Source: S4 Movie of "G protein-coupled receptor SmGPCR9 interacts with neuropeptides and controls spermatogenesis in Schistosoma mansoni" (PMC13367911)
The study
The authors knock down the receptor gene Smgpcr9 and the neuropeptide genes Smnpp26 and Smnpp41 by RNA interference, soaking adult worm couples in double-stranded RNA (dsRNA) in vitro for 15 days, and examine form, movement, pairing, eggs and gonads.

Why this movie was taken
It belongs to a set of five short clips of couples after 6 days of treatment, one per target gene plus two controls. This one is the irrelevant-dsRNA control: worms received dsRNA of ampR, a bacterial ampicillin resistance gene (30 µg/mL). Adult couples (a female lodged in the ventral groove of a male) were perfused from hamsters and kept in M199 medium at 37°C; couples lay eggs in the dish. Monitoring was by bright-field microscopy, with no fluorescent marker described. Single panel, greyscale; a yellow round mark at the bottom edge is not explained. Frame interval and scale are not stated.

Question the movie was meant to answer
What are the body shape and movement of couples after 6 days in irrelevant dsRNA, for comparison with the other clips?

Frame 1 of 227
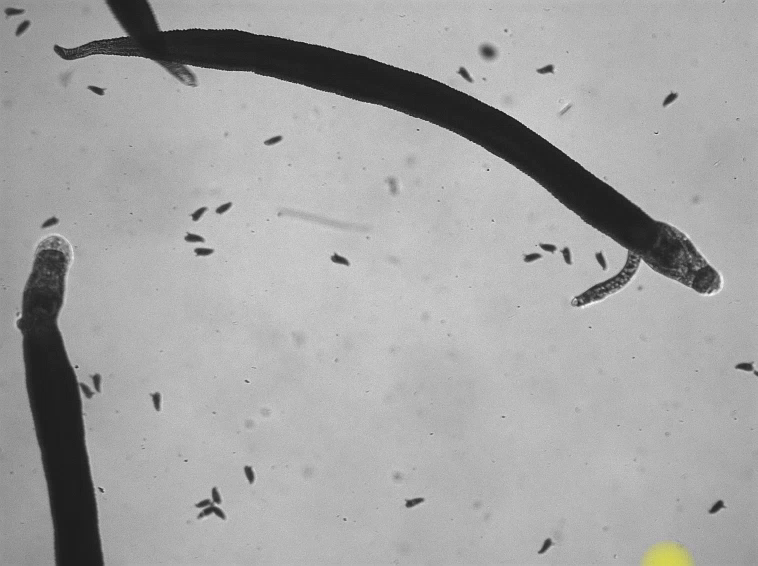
The parasite is living here as a mated pair: the muscular male folds his body into a ventral groove, the gynaecophoric canal, which holds the slender female. From other work, continued contact with the male sustains her ovary and vitellarium, and so egg production. Body-wall and sucker muscles under neural control, including by neuropeptides, shape the worms' posture and movement. The study asks whether Smgpcr9 and two neuropeptide genes are needed for form, movement and pairing. The bacterial ampR dsRNA has no intended worm target, so this clip shows the baseline after dsRNA exposure and six days in culture.

The most fully visible couple is paired and extended. The male's trunk is thick and opaque, with a finely serrated edge probably made by tegumental tubercles, and tapers to a thinner, translucent tail. Near his head, a thin worm end with a small terminal sucker emerges, most likely the female's anterior, while the rest of her is presumably hidden in the canal. A second male-like worm shows its translucent head, but any partner cannot be seen; a third contributes only a tapered end. Scattered eggs, some with a visible lateral spine, indicate that females have laid in this dish, though not when. Movement cannot be judged from one frame.

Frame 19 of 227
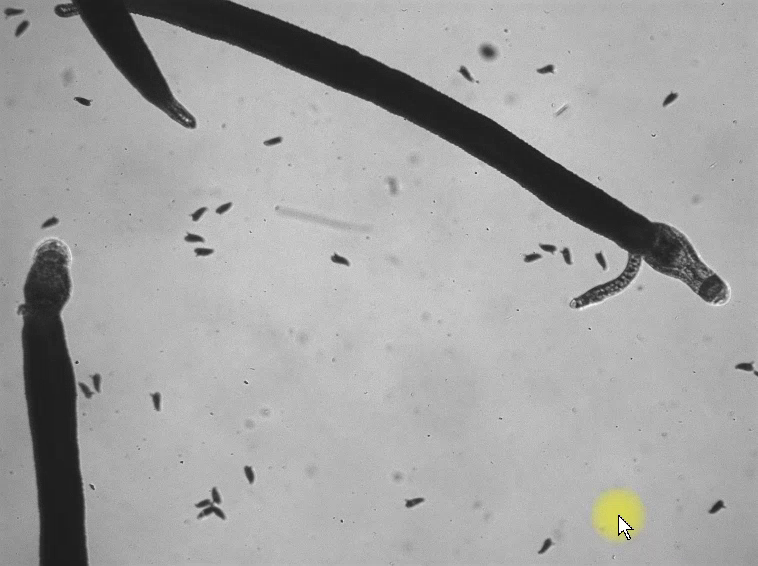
The control worms are moving under their own muscle power, and the visible pair stays together. Most eggs hold their places while the bodies shift, so this is not drift of the medium. The paired male straightens his arched trunk and sweeps his hind end sideways, probably by shifting longitudinal-muscle tone between his two flanks. His forebody becomes longer and narrower behind the oral sucker, as expected when circular muscles squeeze a fluid-filled body lacking a rigid skeleton. The presumed female's front end barely moves, so his bending has not dislodged her.

The second worm does the reverse: its forebody shortens and broadens while its head tip stays almost fixed, which fits longitudinal contraction; whether a sucker is gripping the dish is unclear. The third worm, lying across the male's tail, pushes its tapered end further into view. One egg near the moving tails shifts although neither worm is seen to touch it, so local flow probably carries it. These unsynchronised movements show that neuromuscular function persists after six days, though not its normal rate.

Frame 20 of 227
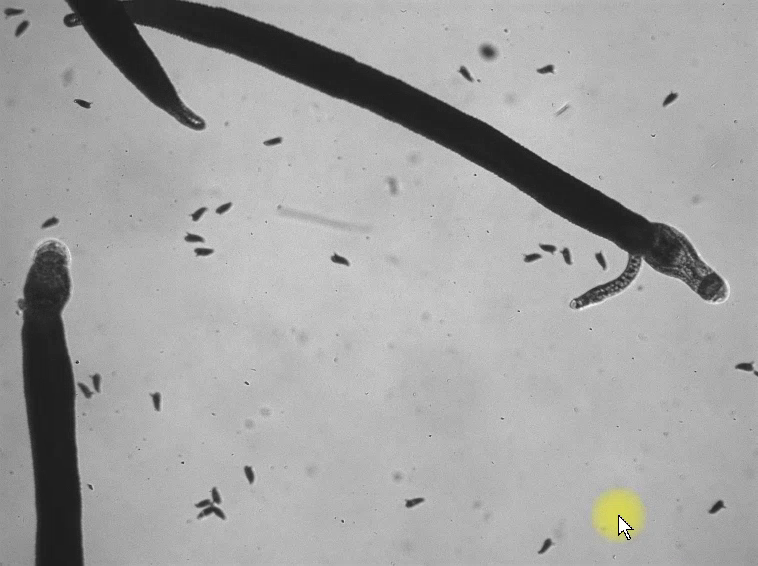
The worms keep flexing in this single frame step, and the movement is confined to the parts behind their heads. The paired male swings his middle and hind trunk toward the side where the presumed female's front end emerges, and his tail tip shifts with it. His forebody and her exposed end barely move, so he pivots about his front. Probably the longitudinal muscles on one flank tighten slightly while the front stays relaxed or is braced by a sucker; a grip cannot be seen.

The second worm does much the same, its trunk edging sideways below a nearly fixed head, so its earlier forebody shortening has paused. The third worm bends its tapered tip outward, and a nearby egg shifts very slightly, while most other eggs stay put, which still argues against drift of the medium. The worms in this control dish can thus bend one region while holding another still, and the visible pair remains joined.

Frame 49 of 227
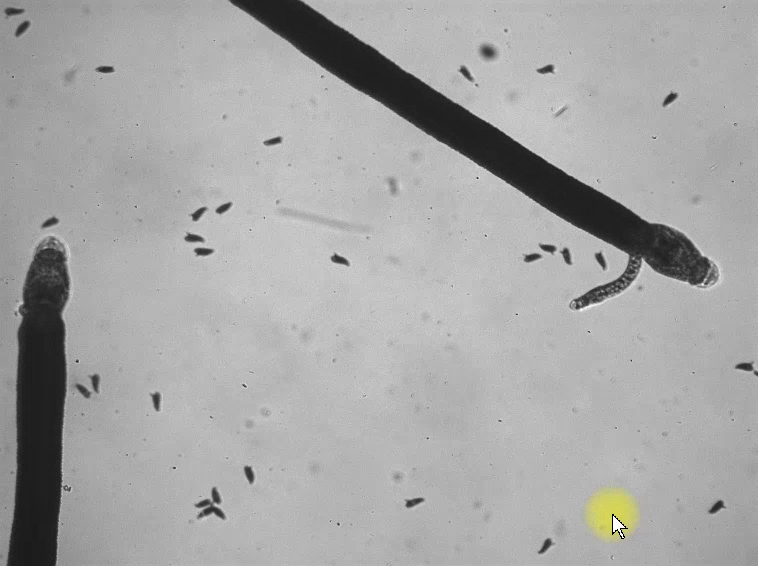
The control worms can move quickly as well as hold a posture. The third worm sweeps its tapered end sideways along the male and out of view early on, blurring mid-stroke, which fits a brief, strong contraction of longitudinal muscle on one flank. One nearby egg is carried after the retreating bodies and slows to rest while the others barely move, so local flow probably drags it.

The paired male first carries his trunk a little further toward the side where the female emerges, then reverses, straightening his arched trunk and swinging his hind end away from her side. Most of this return swing comes early, then he nearly holds the line, probably as muscle tone evens out between his flanks. His forebody then shortens and thickens, pulling the oral sucker back, as longitudinal contraction would do. The sucker is therefore not firmly anchored, weakening the earlier idea that it braces him, though the ventral sucker might. The female's exposed end stays still. The second worm slowly shifts its trunk sideways beneath a nearly stationary head.

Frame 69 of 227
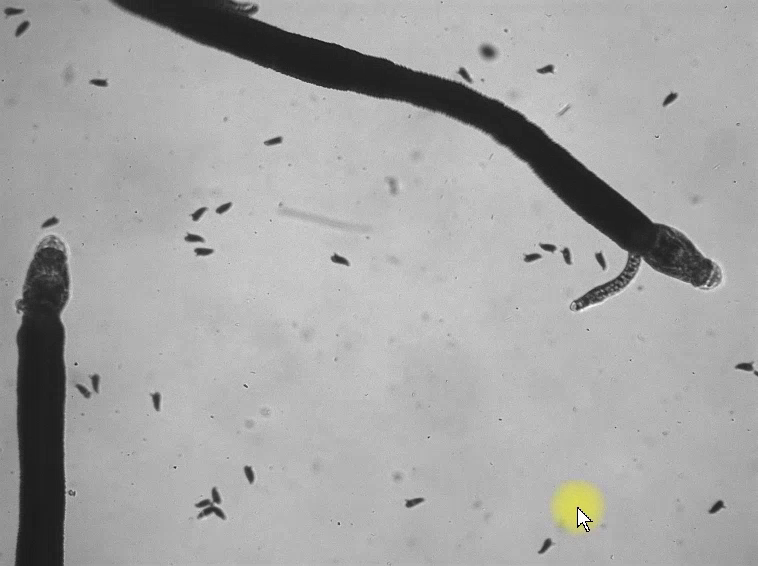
The paired male breaks his straight posture with a local bend in mid-trunk, probably by contracting longitudinal muscle on the flank where the female emerges while the opposite flank lengthens. He first holds almost still, then a slight kink appears and deepens with increasing speed. His mid-trunk bows away from her side while the visible hind part swings toward it. A weak opposite curve behind the main bend makes a shallow S, so different body regions are probably bending separately. The trunk also narrows at the bend and its serrated edge stands out, which fits circular contraction or a slight roll.

His forebody and her exposed front barely move, so the coupling withstands this bending. A thin, translucent worm part appears beside his hind trunk; it could be a curled tail or another worm. One nearby egg drifts the same way as the swing, probably in local flow. The second worm straightens its trunk beneath a steady head.

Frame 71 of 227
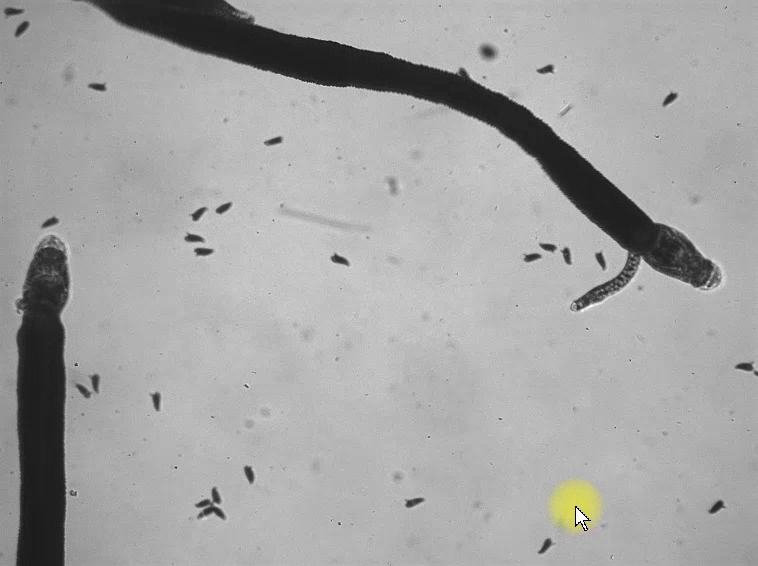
The paired male keeps deepening the same bend, so this is the continuation of one contraction rather than a new movement. His mid-trunk bows further from the female's side, sliding across a stationary egg, while his visible hind trunk moves toward her side. The weak opposite curve behind the main bend also persists, as expected if separate trunk regions are bent at once, probably by longitudinal muscles shortened on opposite flanks.

His forebody and the female's exposed front still hardly move, so the pair stays coupled while the trunk flexes. The translucent part beside his hind trunk comes further into view and moves the same way as he does. It looks like the end of the third worm, which swept out of view along this same stretch of the male, so it is probably that worm returning, though a curled tail of his own is not excluded. One egg near the hind trunk again drifts with the swing, as local flow would predict. The second worm holds its posture.

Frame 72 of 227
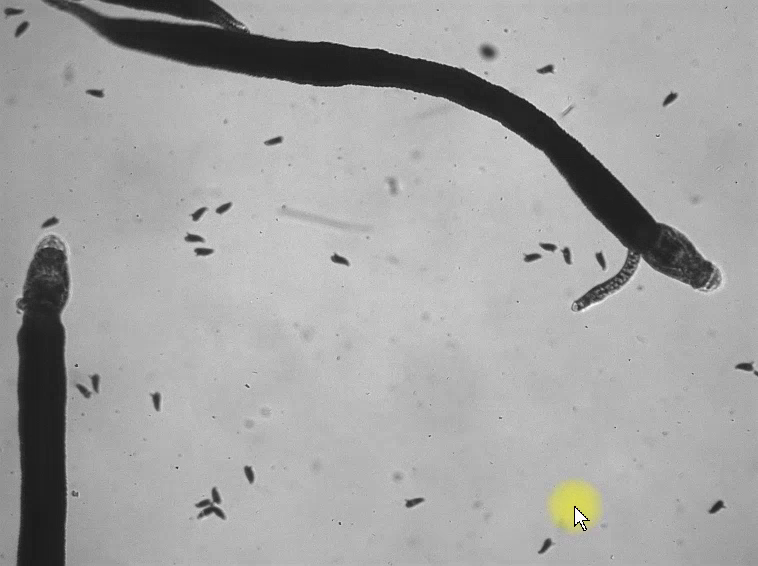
The paired male is still in the same bend, but his shallow S is smoothing into one long arc. His mid-trunk bows a little further and now covers the egg it had been sliding across, while his hind trunk swings toward the female's side and levels out. The weak opposite curve has nearly gone from most of the trunk, probably because the flank that held it relaxes, or because longitudinal contraction on the female's side spreads backward.

The swing, perhaps with some shortening, also brings his narrowing tail into view. Beside it, separated by clear medium, lies a dark body that tapers to the translucent tip. The tip is therefore not his own tail: it is probably the third worm's end, back beside him, though a female's hind body remains possible.

His forebody and the female's exposed front hold still, so the pair stays joined. One egg near the hind trunk again drifts with the swing, and the second worm barely changes.

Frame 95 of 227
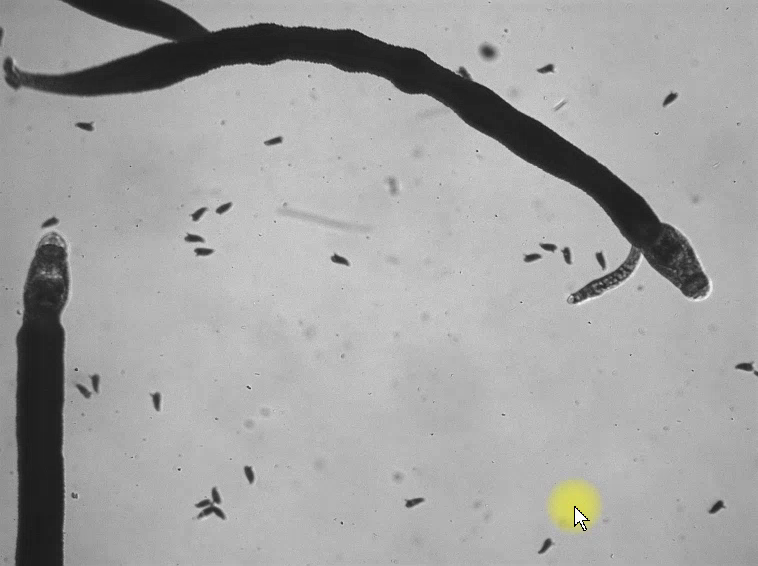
The paired male's single bend breaks up along his trunk. The front part of the bend moves toward his shoulder, his mid-trunk straightens and uncovers the egg it had hidden, and a separate arch builds in his hind trunk, swinging his tail toward the female's side and fully into view. Longitudinal contraction on the female-side flank therefore probably eases in the middle while it strengthens near both ends, rather than sweeping backward as one wave. His trunk outline becomes lumpy as the arch grows, probably from uneven contraction, though the female's body inside the canal could also make bulges.

His curled tail tip sweeps across two eggs, shifting one aside and carrying the other along with it, so the dark, hooked look of the tip is partly an egg. Another egg follows the swing without contact while most others stay put, as local flow predicts. The neighbouring tapered end stays nearly level along him and disappears at his edge as he moves against it, so it has probably passed above or below him rather than drawn back; it is most likely the third worm's.

His forebody turns only slightly and the female's exposed end shifts little, so the pair stays joined. The second worm's side bump, probably its ventral sucker, drops out of profile, suggesting retraction or a slight roll.

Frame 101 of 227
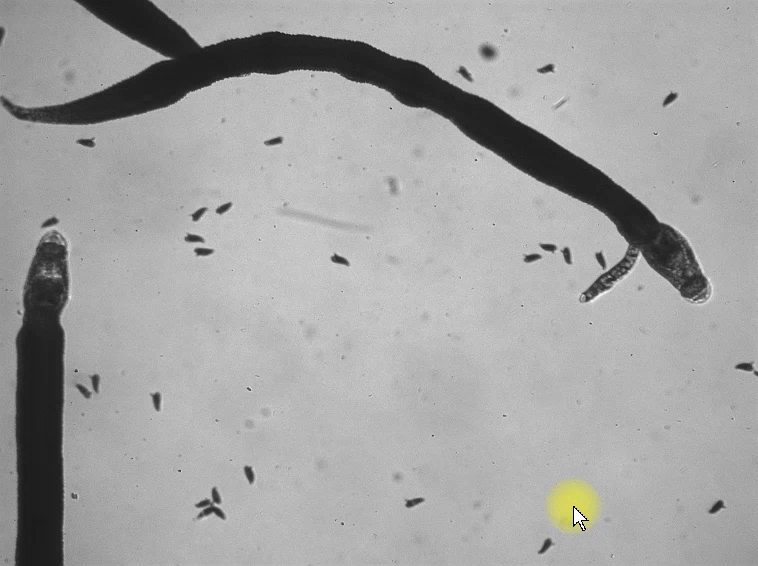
The paired male keeps bending his hind body toward the female's side, and the swing now also carries his mid-trunk, which clears the egg beside it. His tail travels furthest while the forebody hardly moves, as expected if longitudinal muscle on that flank is still shortening behind a nearly still front. His curled tail tip opens into a slender, translucent point. The egg it was carrying merges with the base of the curl and then disappears against the tail, so the hook was a real muscular curl made to look thicker by an egg, which probably still lies against him.

The presumed female's exposed front straightens and shortens steadily, by roughly a seventh, drawing its tip toward the male. With his head nearly still, this is probably her own longitudinal contraction or a slight withdrawal into the canal, which suggests that she too retains muscle activity. The pair remains joined.

The third worm's tapered body tilts along with the male's trunk; whether it moves itself or is pushed is unclear. One egg again drifts with the tail, and the second worm barely changes.

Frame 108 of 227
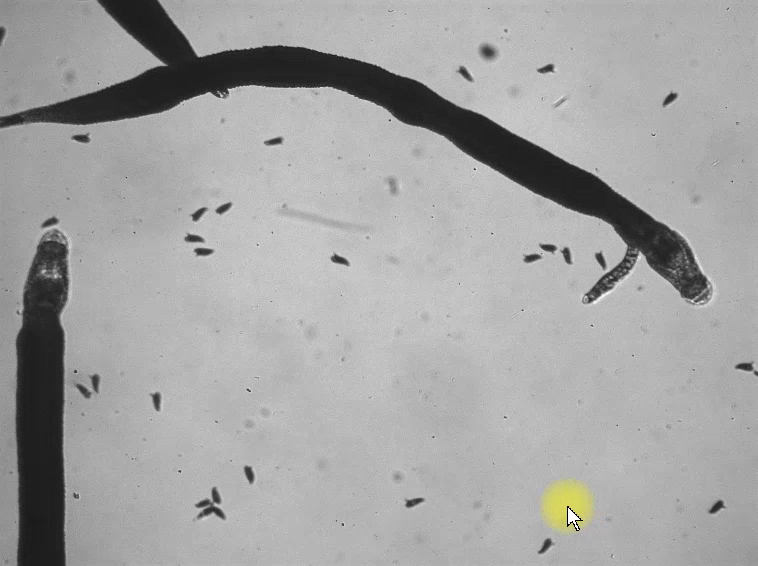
The paired male now relaxes his arch instead of deepening it. His mid-trunk sinks steadily toward the female's side while his head and tail base stay nearly level, so the curve flattens. His curled tail tip straightens and slides out of view. Probably the longitudinal muscle on the female's side lets go, and circular muscle may also squeeze the body longer. The outline behind the mid-trunk smooths as the bend eases, which favours uneven contraction as the cause of those lumps; one bulge persists there and could still be the female's body or a local constriction.

A small translucent tip emerges on the far side of his trunk, roughly in line with the third worm, then shifts tailward as that worm steepens. His trunk moves toward this tip, so he did not uncover it; the third worm's end most likely crosses him, though the female's tail is not excluded.

The female's exposed front shifts only slightly, and the pair stays joined. The second worm holds its posture.

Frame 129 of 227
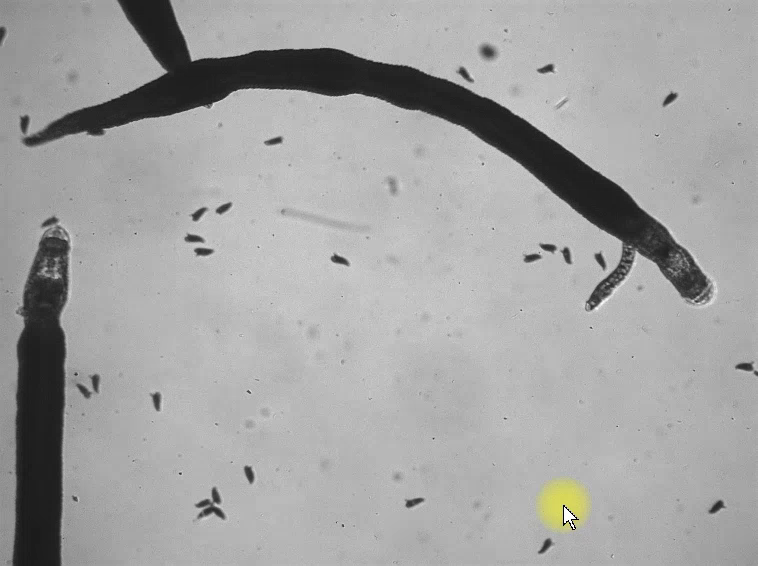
The paired male contracts again on the female's side, rebuilding the arch he had been relaxing. His trunk first changes slowly, then its front half bows away from her, and late in the interval his tail sweeps quickly toward her side. The curled tip comes back into view. It leaves behind an egg that emerges from beneath it, probably the one it had carried, while a second egg moves headward as the tail slides over it, so the hind body probably shortens as well as bends. A new bulge forms in mid-trunk as the arch returns, further support for uneven contraction causing these lumps.

Behind his steady oral sucker, the forebody narrows and the pinched neck fills out, probably as circular muscle tightens in front and body contents shift. The female's front curves slightly but stays out, and the pair holds.

The translucent tip beneath his trunk almost disappears, either covered by him or withdrawn, while the third worm steepens. The second worm's side bump returns to profile, so its probable ventral sucker retracts or turns reversibly.

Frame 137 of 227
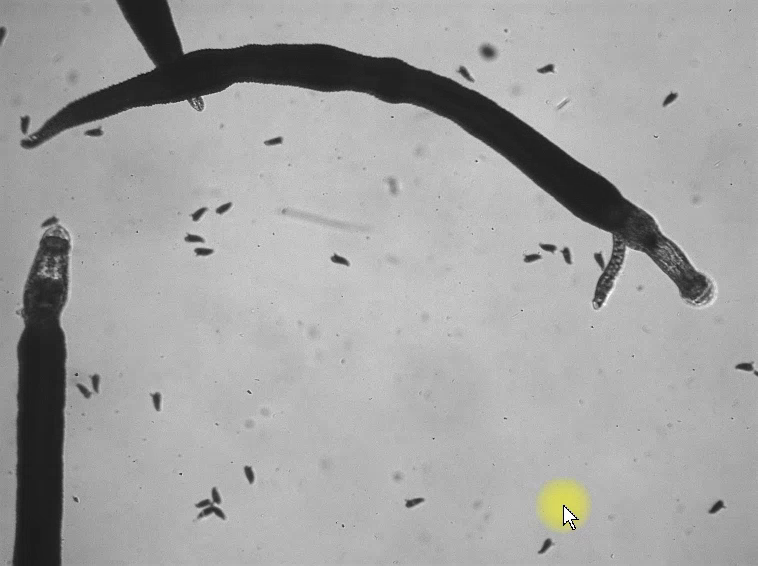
The paired male now draws his trunk backward while his oral sucker stays put, so his forebody is stretched longer and thinner between them. Probably longitudinal muscle shortens the front half of the trunk while circular muscle squeezes the forebody. The mid-trunk pinch deepens with a bulge beside it, as uneven contraction would produce. A fixed sucker under this stretch revives the idea of a temporary grip, though attachment cannot be seen.

His hind body works in two phases: the tail tip first pulls slightly headward, then extends back as the hind trunk lifts away from the female's side and uncovers an egg. The tail stays curled at its tip.

The female's exposed front swings toward his head as its base is carried back with his trunk, so the pair remains coupled.

The translucent tip reappears, partly uncovered by the male, and shifts tailward in step with the third worm, strengthening the view that it is that worm's end. The second worm barely changes.

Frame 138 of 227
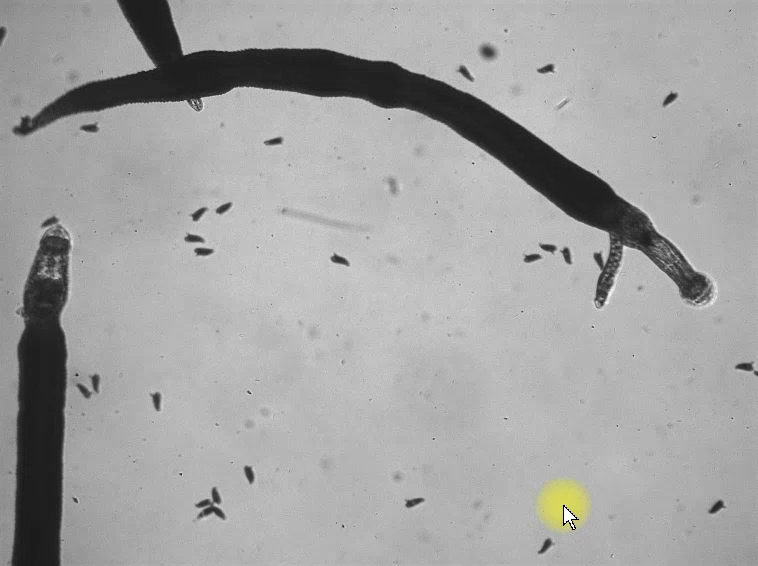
The paired male is easing his arch while still drawing back from his stationary oral sucker. His mid-trunk sinks toward the female's side as his hind trunk and tail lift the other way, so the curve flattens along most of its length. Probably the longitudinal muscle on the female's side keeps relaxing, while the opposite flank may pull the tail across. The mid-trunk bulge travels slightly tailward with the body, so this looks like displacement of an existing constriction rather than a new contraction.

His tail tip reaches backward onto a neighbouring egg; the knobbed end is therefore probably that egg overlapping the tip, not a tighter curl. A second egg drifts with the lifting tail while distant eggs stay put, again fitting local flow.

The base of the female's front is carried back slightly and its tip swings toward the male's head, so she stays coupled. The other two worms barely change.

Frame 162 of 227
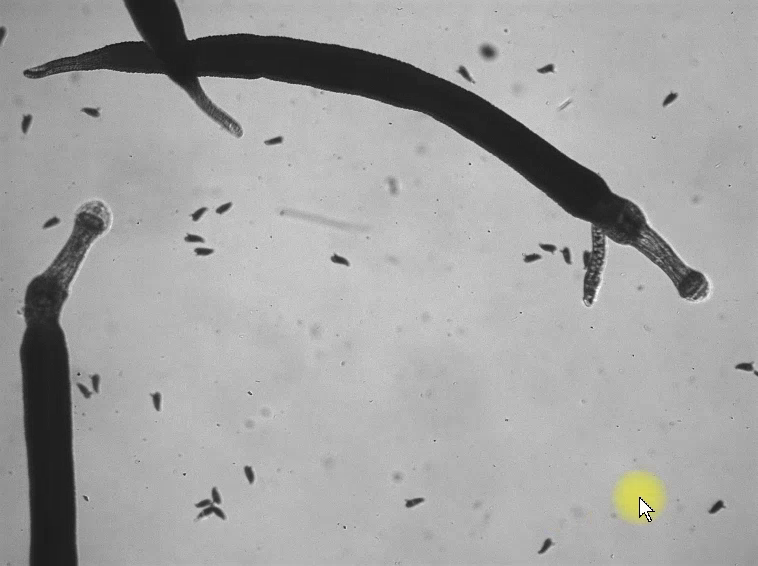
The second worm stops merely holding its head and starts reaching. Its broad forebody bends away from the egg beside it, then grows long and narrow, probably as circular muscle squeezes the fluid-filled body and longitudinal muscle on one flank steers it. The oral sucker first draws into a cone, then quickly opens into a rounded cup at the end of the reach, as its own musculature would allow. In blood vessels, schistosomes creep by extending and gripping with their suckers; no grip is visible here.

The third worm pushes its translucent end across the male, slowly and then faster. The dark body now runs continuously into that tip, settling that it is this worm's end and not the female's tail.

The paired male's tail lifts and straightens, leaving an egg behind, which confirms the knob was an overlapping egg. His mid-trunk pinch smooths, probably as uneven contraction relaxes. The female's front is carried back with his trunk, so the pair stays joined.

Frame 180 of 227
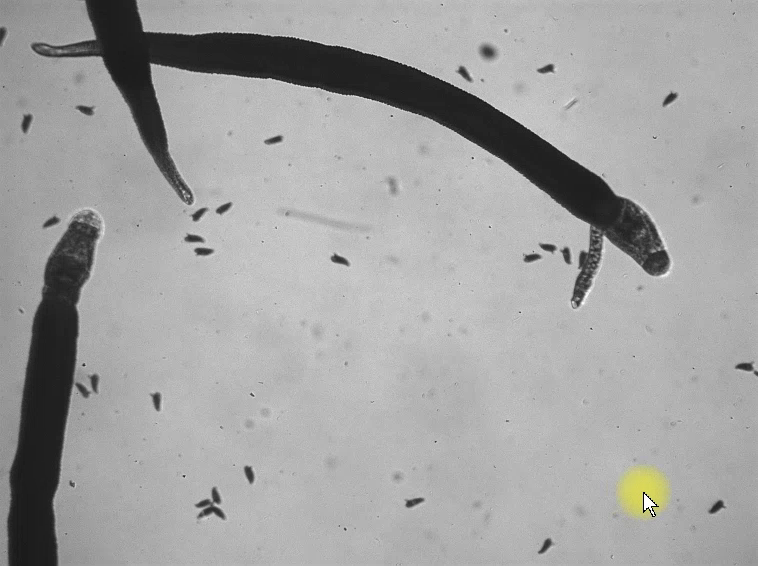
Two worms now shorten their forebodies at once, but with opposite results. The second worm follows its reach by contracting longitudinal muscle: its forebody thickens quickly and then holds, while the oral sucker slips back only a little and the trunk is drawn forward behind it. Extending and then hauling up the body is the pattern of schistosome creeping, so the sucker probably resisted the pull, perhaps by gripping, though adhesion cannot be seen. Its trunk later tilts and a shallow kink forms further back.

The paired male first holds his forebody long, then steadily retracts it. Here the shoulder stays put and the oral sucker travels back, so his head is free, and any grip during the earlier stretch was temporary. His tail lifts slowly away from the female's side. Her exposed front bends slightly away from his head over a steady base, so the pair stays coupled.

The third worm keeps sliding across him, its curved tail straightening as it advances.

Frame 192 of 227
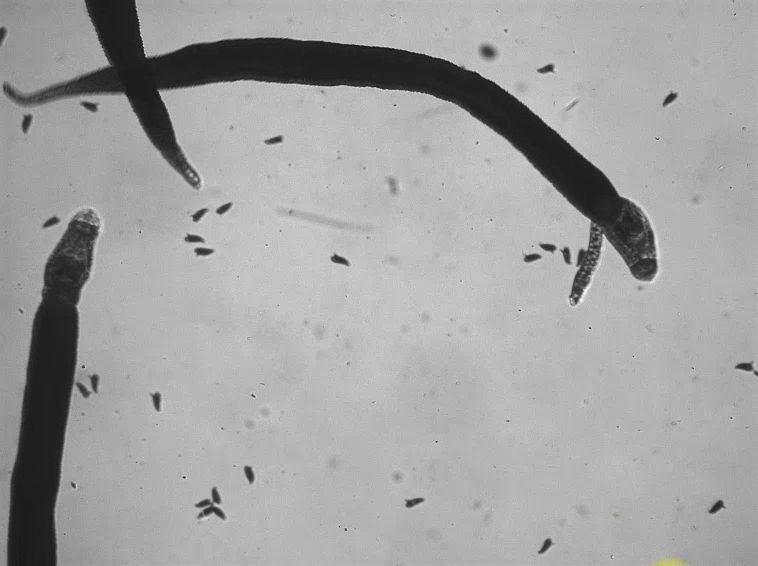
The paired male stretches slowly, then snaps into a new arch. At first his tail creeps backward while the trunk barely bends, and a faint kink forms in the front trunk. Then, fast enough to blur, his mid-trunk bows away from the female and over an egg as his tail whips toward her side. Longitudinal muscle on her flank is probably contracting quickly. The front trunk also narrows and the tail reaches further back, so circular squeezing probably lengthens him as he bends. One egg beside the tail shifts slightly while distant eggs stay put.

His forebody swings slowly and steadily toward the female, separately from the trunk's burst. Her exposed front hardly moves, so the coupling withstands even this rapid stroke.

The third worm stops advancing and draws its tip back. At the crossing the male moves in the opposite direction, so this is probably its own contraction rather than a push from him. The second worm largely holds its shortened posture.

